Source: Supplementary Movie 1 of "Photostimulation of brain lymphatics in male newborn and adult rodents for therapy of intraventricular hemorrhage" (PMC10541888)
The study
The authors shine near-infrared laser light (1267 nm) on rodents, study the drainage of blood cells and tracers from the brain ventricles through lymphatic vessels, and ask how the light acts on those vessels.

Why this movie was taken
Meningeal lymphatic vessels are too thin and transparent to monitor in real time, so a lymphangion (vessel segment) in the mesentery serves as a model. This is the recording before photostimulation; a companion movie was taken after it. It is a single greyscale view with no fluorescent marker. The methods describe transmitted light, a 10x objective and capture at 40 frames per second; the results text instead calls the assay OCT, but the frames look like transmitted light. The green line across the vessel and two red dots appear to be the software overlay: vessel walls are detected along a drawn line to measure diameter. The animal is probably a mouse. No scale bar or clock is shown, and many frames are repeats, so playback speed is uncertain.

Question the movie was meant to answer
How does the width of the lymphatic vessel behave over time before any light is given?

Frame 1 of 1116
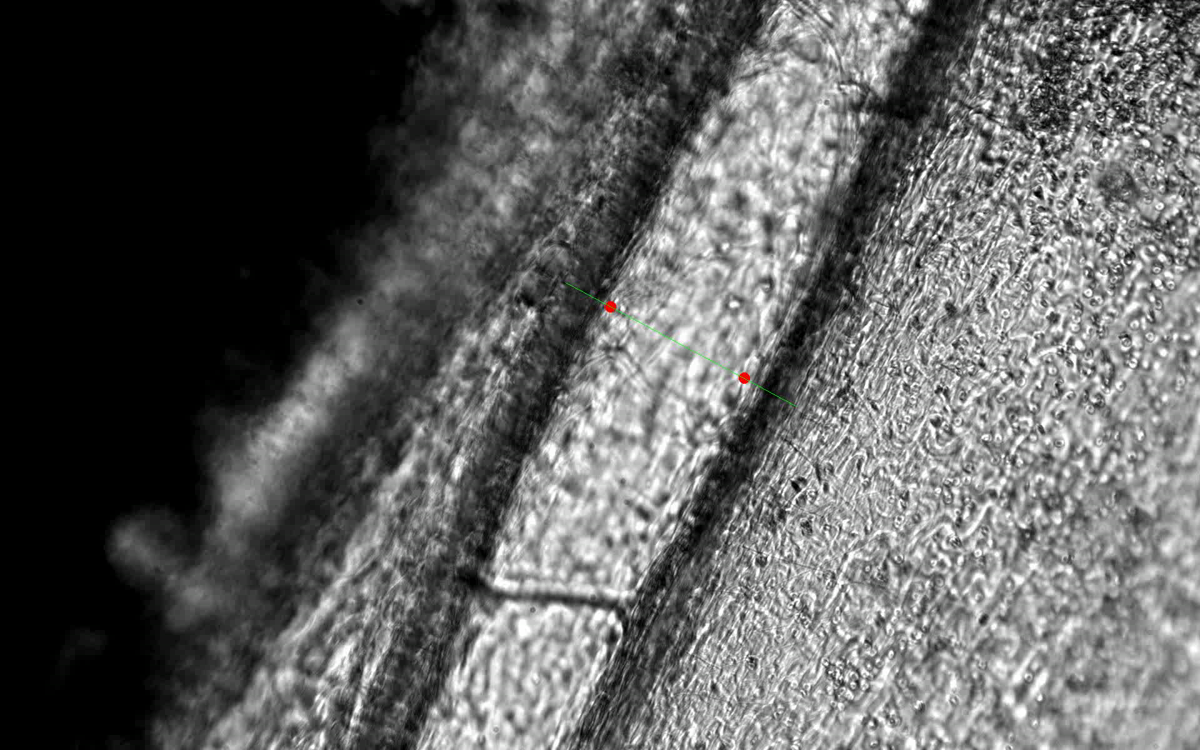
This is a collecting lymphatic in the mesentery, the sheet that carries lymph from the gut toward the thoracic duct. In such vessels, endothelium lines the lumen, lymphatic muscle wraps the wall, and one-way valves divide the tube into lymphangions. From other work, stretch and pacemaker activity trigger muscle action potentials; calcium enters, the segment squeezes lymph past the downstream valve, then relaxes and refills. Endothelial nitric oxide released by flow helps it relax. The experiment asks how this wall behaves without light, so that any change in tone or pumping after 1267 nm illumination can be judged against it.

Here the lymphangion is open: its walls run nearly parallel, dark where they refract transmitted light, and the pale lumen holds no dense column of red cells, as expected for lymph. The tracking dots sit at the inner wall edges, so the measured width is roughly that of the lumen. Fine curved lines at the upper end may be valve leaflets. The sharp dark bar crossing the lower end runs straight and seems to continue past one wall, so it is more likely a fine blood vessel or a fibre lying over or under the lymphatic than a valve. One frame cannot say whether the muscle is relaxed, mid-beat or holding steady tone, nor which way lymph flows.

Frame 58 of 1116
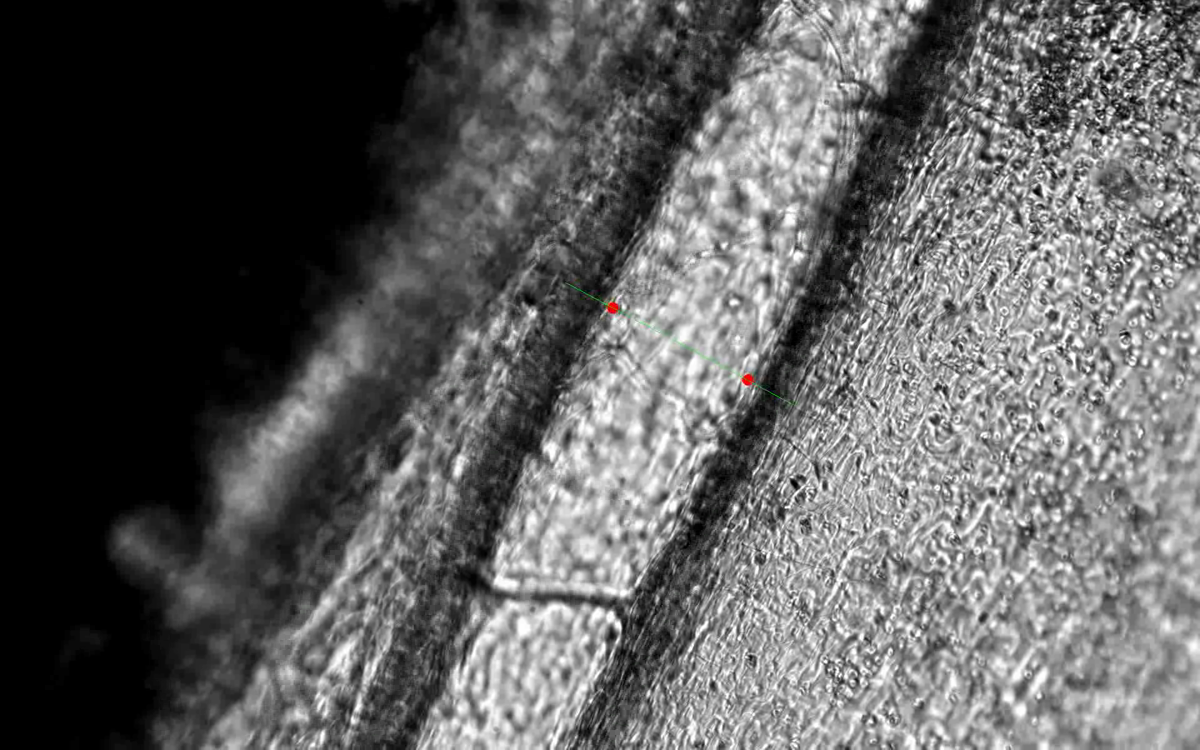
The lymphangion holds its calibre for most of this stretch, then begins to narrow: from about frame 48 the tracked walls draw together by just under two percent, and the tissue beside each wall moves inward with them. This is far from a beat. Rat mesenteric lymphatics chosen for pumping studies narrow by at least a quarter (PMC3978029). A slight rise in muscle tone, a fall in filling pressure or a small focus change could each explain it.

Lymph is stalled at first, with small bodies, probably immune cells, parked in the lumen. At about frame 45 it starts toward the lower end, and one cell covers 0.7 of a vessel width in 12 frames.

Blood moves separately. A dark line appears above the lower bar, entering at a hooked point on one wall and sweeping along a fixed path to the other, almost certainly a train of red cells in a fine blood vessel crossing the lymphatic. The bar also loses its dark column over part of its length for single moments near frames 17 and 37, as a plasma gap would do in a second, packed vessel. Much of the lumen's mottling, including a bright spot near the measurement site, never moves and probably belongs to the wall or mesentery.

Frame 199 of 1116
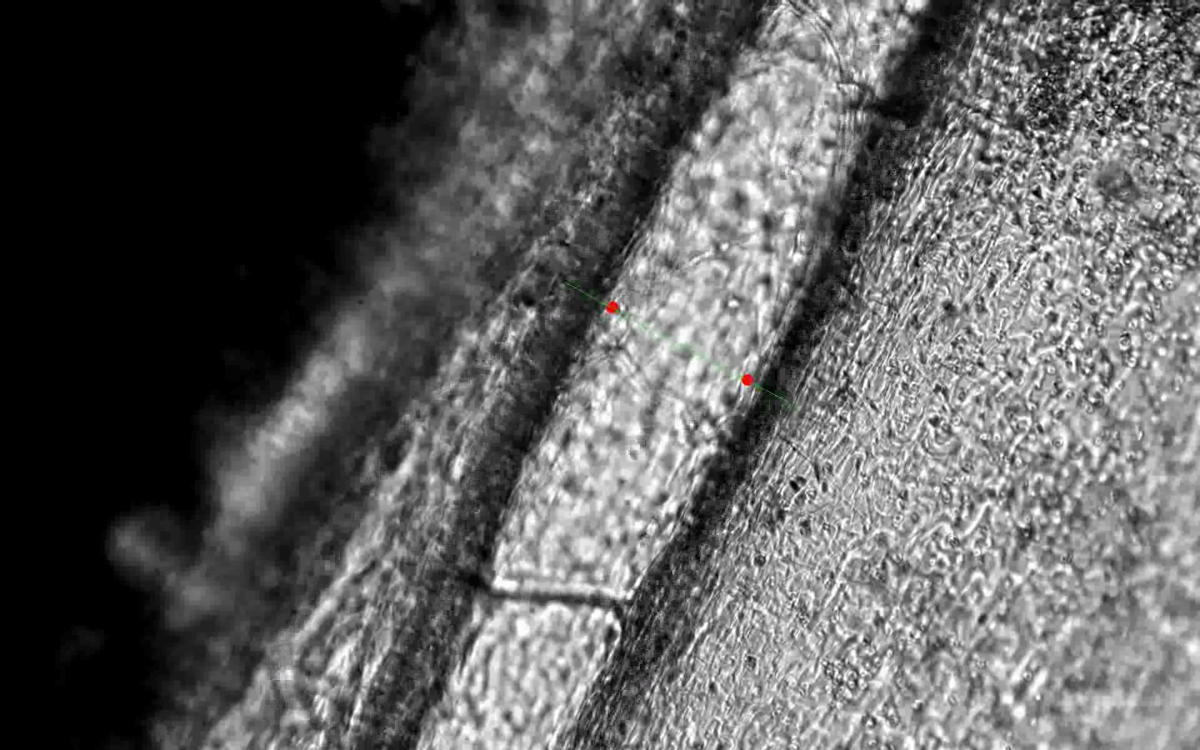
The lymphangion makes its one clear change of calibre so far: the tracked walls close to about four percent below their starting separation by frame 70, stay there until about 100, then reopen, recovering more than half of the loss by 199. The narrowing appears all along the visible segment, at one to three percent elsewhere, so it is not a slip of one tracking dot. It is too shallow and slow to reopen to look like a beat; slight muscle tone, lower filling pressure or a small focus change remain possible.

Lymph moves only briefly with it. The surge toward the lower end fades by about frame 65, cells sway back by about a fifth of a vessel width between frames 80 and 105, lymph stands still until about 155, and then it runs toward the lower end again.

A long, dense train of red cells crosses above the lower bar from about frame 95 to 150, always from the hooked wall to the opposite one, followed by single cells spaced by plasma. One cell takes about 16 frames to cross, so sparse views show the train as a line that grows, spans the lumen and vanishes. The bar opens another plasma gap near frame 90, which makes it a blood vessel rather than a valve.

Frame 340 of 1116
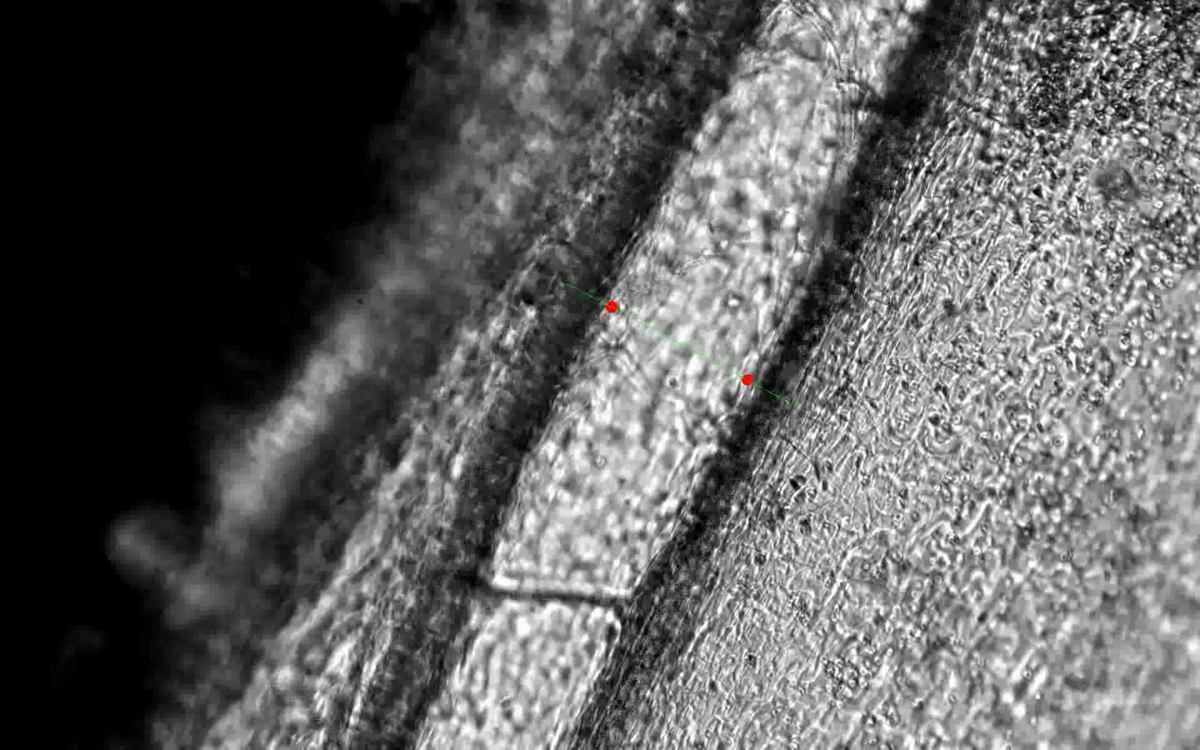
Lymph now streams through a vessel whose wall hardly moves. Many small bodies, probably immune cells with perhaps a few stray red cells, pass toward the lower end in parallel tracks. They speed up to about one vessel width every 12 frames near frame 275, then slow to a tenth of that by 340. The tracked walls stay within about two percent and end less than one percent from where they began, so no squeeze of this segment drives the surge. Pressure from neighbouring segments or from the gut probably does.

The bodies travel at different speeds at the same moment, as expected when lymph runs fastest in mid-lumen and slowest near the wall. Single bodies can be followed from near the upper end to beyond the lower bar, so flow direction here is clear.

Blood crosses independently. Another train of red cells enters at the hooked wall near frame 265, fills the path above the bar and leaves at the opposite wall by about 318. A thin line just below the measurement site flashes in and out within a few frames, probably plasma and cells passing quickly through another fine vessel.

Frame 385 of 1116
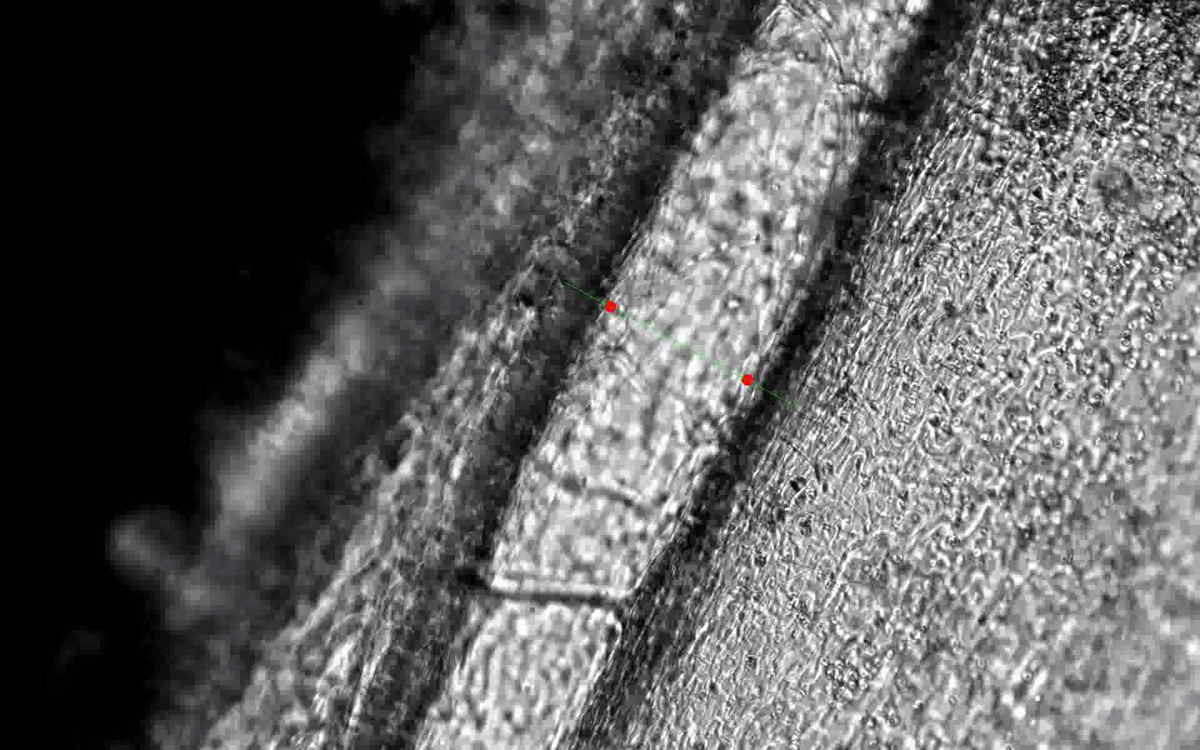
Lymph surges once more toward the lower end and then stops abruptly. A small dark body, probably an immune cell, covers about 1.6 vessel widths between frames 341 and 381, slowly at first and then at about one vessel width every 14 frames. By the end of this stretch the cells have halted. The tracked walls separate by about one percent through the same period, so the segment fills slightly or loosens; it does not squeeze. The drive and the sudden stop therefore come from outside this segment, perhaps a neighbouring lymphangion or a shift in tissue pressure.

In the fine blood vessel above the lower bar, a sparse string of red cells passes near frame 350 and a denser train enters from the hooked wall at about 370, spanning the lumen by 385. Its direction is the same as in earlier trains, while lymph has changed speed severalfold, so blood in this vessel and lymph in the lumen move independently. The line beside the crossing lines is a separate path and not the same object in another place.

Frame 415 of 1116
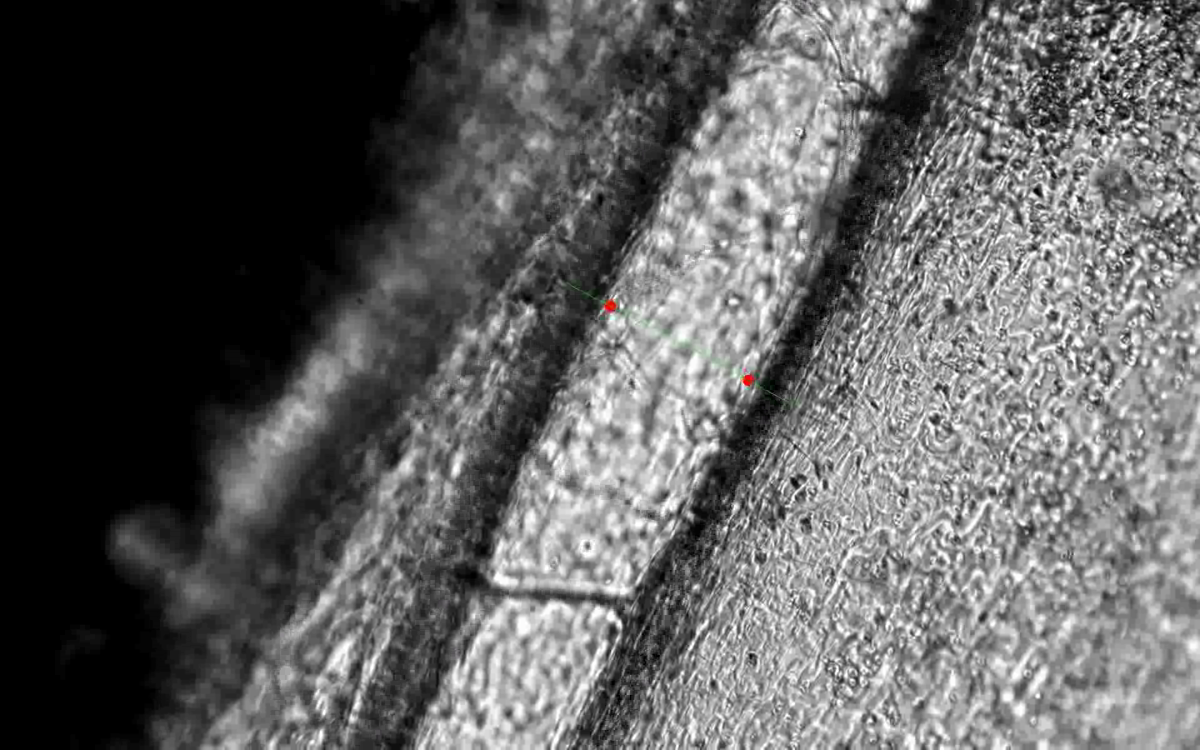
Lymph now flows backward. From about frame 388 every body that can be followed, from beside the lower bar to near the upper end, moves toward the upper end, at about one vessel width every 80 frames, much slower than the surge before it. The round body just above the bar, probably an immune cell, is one of these and climbs by nearly a fifth of a vessel width. The tracked walls stay within one percent, so neither the surge nor its rebound comes from a beat here. Pressure downstream has probably risen, or the upstream push has relaxed, and no closed valve is holding the column in this segment.

The fine curved lines at the upper end, the best candidates for valve leaflets, do not visibly move during this reversal.

Above the bar, the last of the dense red-cell train leaves at the wall opposite the hook by about frame 400, tail last, and a loose string of single cells follows. The line that seemed to break up is therefore blood thinning out in a fine vessel, with plasma between the remaining cells, and not leaflets parting.

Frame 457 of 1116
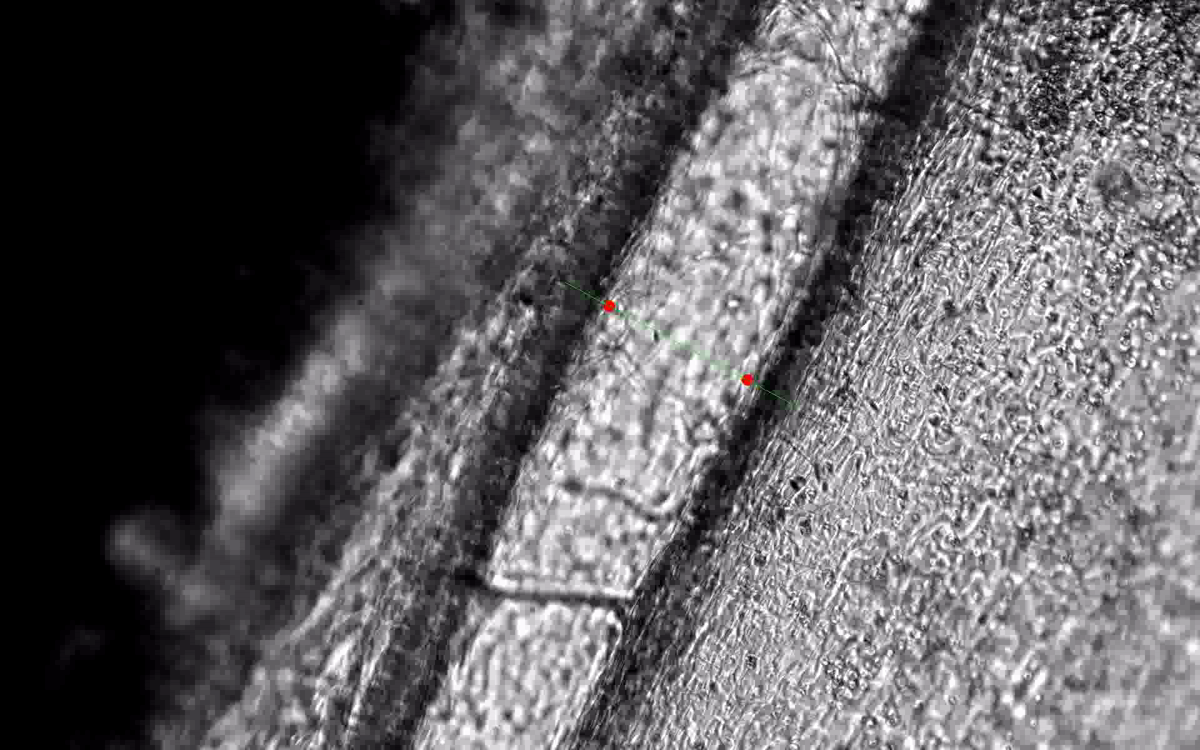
Lymph keeps drifting backward and then comes to rest. One body, probably an immune cell, moves toward the upper end by about 0.8 of a vessel width between frames 417 and 455, and the small dark body near the measurement line by about a third, slowing to a halt at about 455. Since separate bodies move the same way together, they are carried by lymph and not crawling on the wall. Some reach and pass the level of the curved lines at the upper end, and those lines stay still, so if they are valve leaflets they do not shut against this slow reversal. From other work, brief backflow between pulses occurs in a minority of mouse leg lymphatics (PMC4932526).

The tracked walls stay within one percent, so the column moves without any squeeze here.

A new, dense train of red cells enters the fine blood vessel above the bar at the hooked wall at about frame 445 and extends across most of the lumen by 457. The hook is simply where this vessel bends as it reaches the edge of the lymphatic, which is why every train seems to grow from the same place.

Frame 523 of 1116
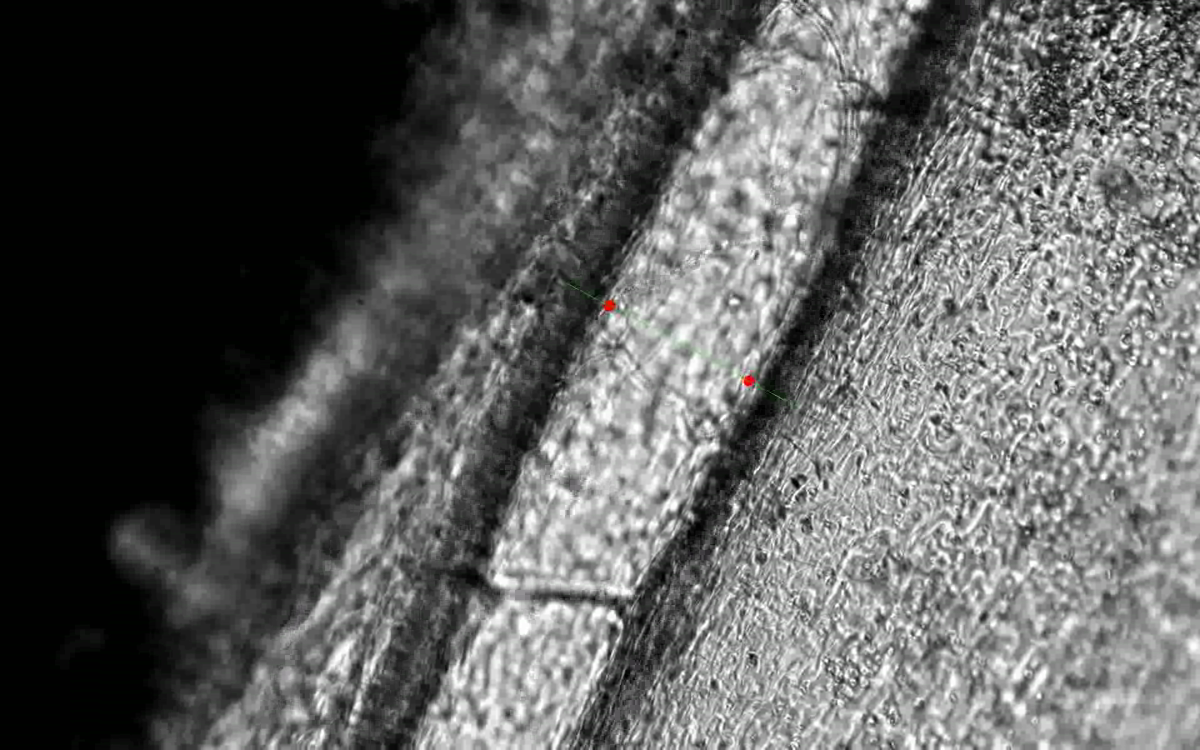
Lymph stands still for most of this stretch and then runs forward again. The small dark body near the measurement line, probably an immune cell, stays in almost the same place until about frame 505. It then slides toward the lower end, followed by faster bodies that by about 523 move at roughly one vessel width every 17 frames. The cell is not stuck to the wall, since it arrived with the backward drift and leaves with the forward one. The tracked walls stay within about two percent, so a pause and a restart of flow both happen without a local beat.

Two separate trains of red cells cross in the fine blood vessel above the bar. The first clears at the hooked wall and leaves at the opposite wall by about frame 485; the second enters near 497 and is mostly gone by 528. Their order never changes, from hook to opposite wall, because blood in this vessel flows one way. The spacing between trains is irregular across the recording so far, which fits uneven packing of red cells and gives no reason to assign a rhythm.

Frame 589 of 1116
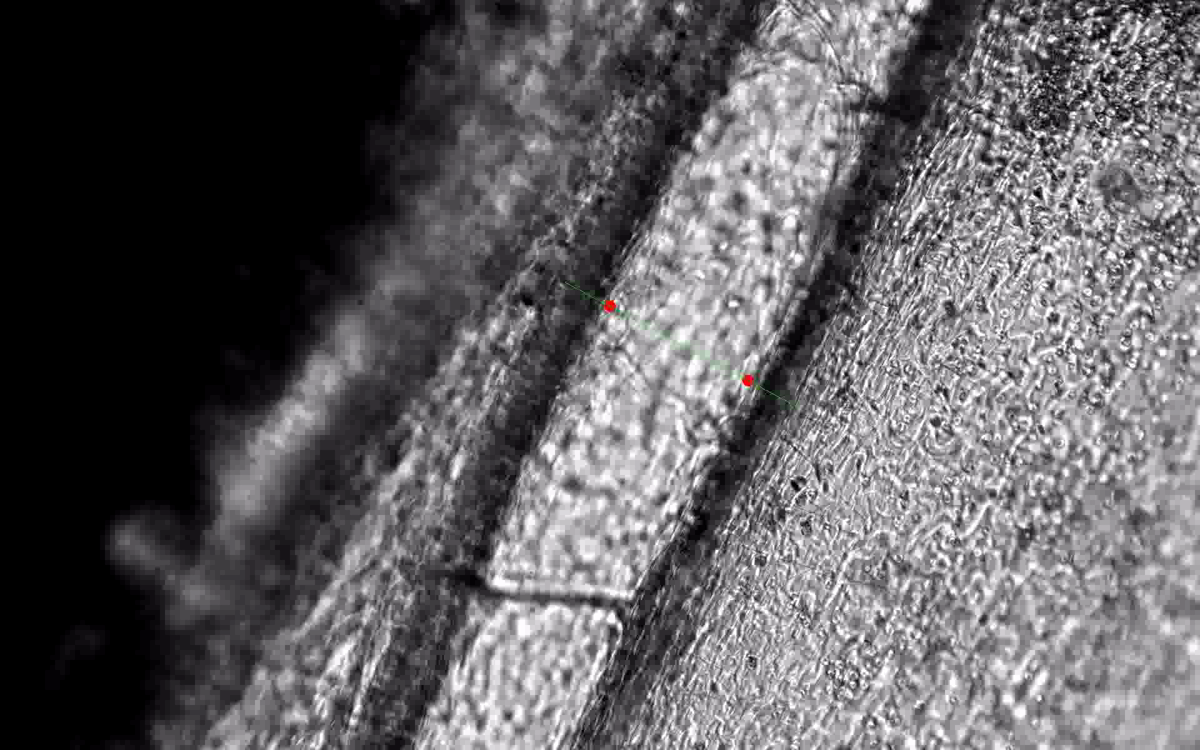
The lymphangion has now gone through just over half the recording without a beat, and its tracked walls stay within about two percent, yet lymph is flowing briskly through it. Bodies, probably immune cells, stream toward the lower end; the fastest cover about 1.2 vessel widths in 14 to 18 frames, while others in the lumen at the same time move several times more slowly. That spread suits a tube with fast flow in its core and slow flow near the wall. Before light, this segment therefore acts as a conduit: lymph passes without this wall pumping it, driven probably by pressure from upstream segments or from the gut.

In the fine blood vessel above the bar, a small compact group of red cells enters at the hooked wall near frame 545, passes through mid-lumen near 560 and leaves at the opposite wall. A broader, paler train follows from about 565. The dark piece in mid-lumen is a group in transit between the two walls. The thin line just below the measurement site flashes again for a moment and belongs to its own path.

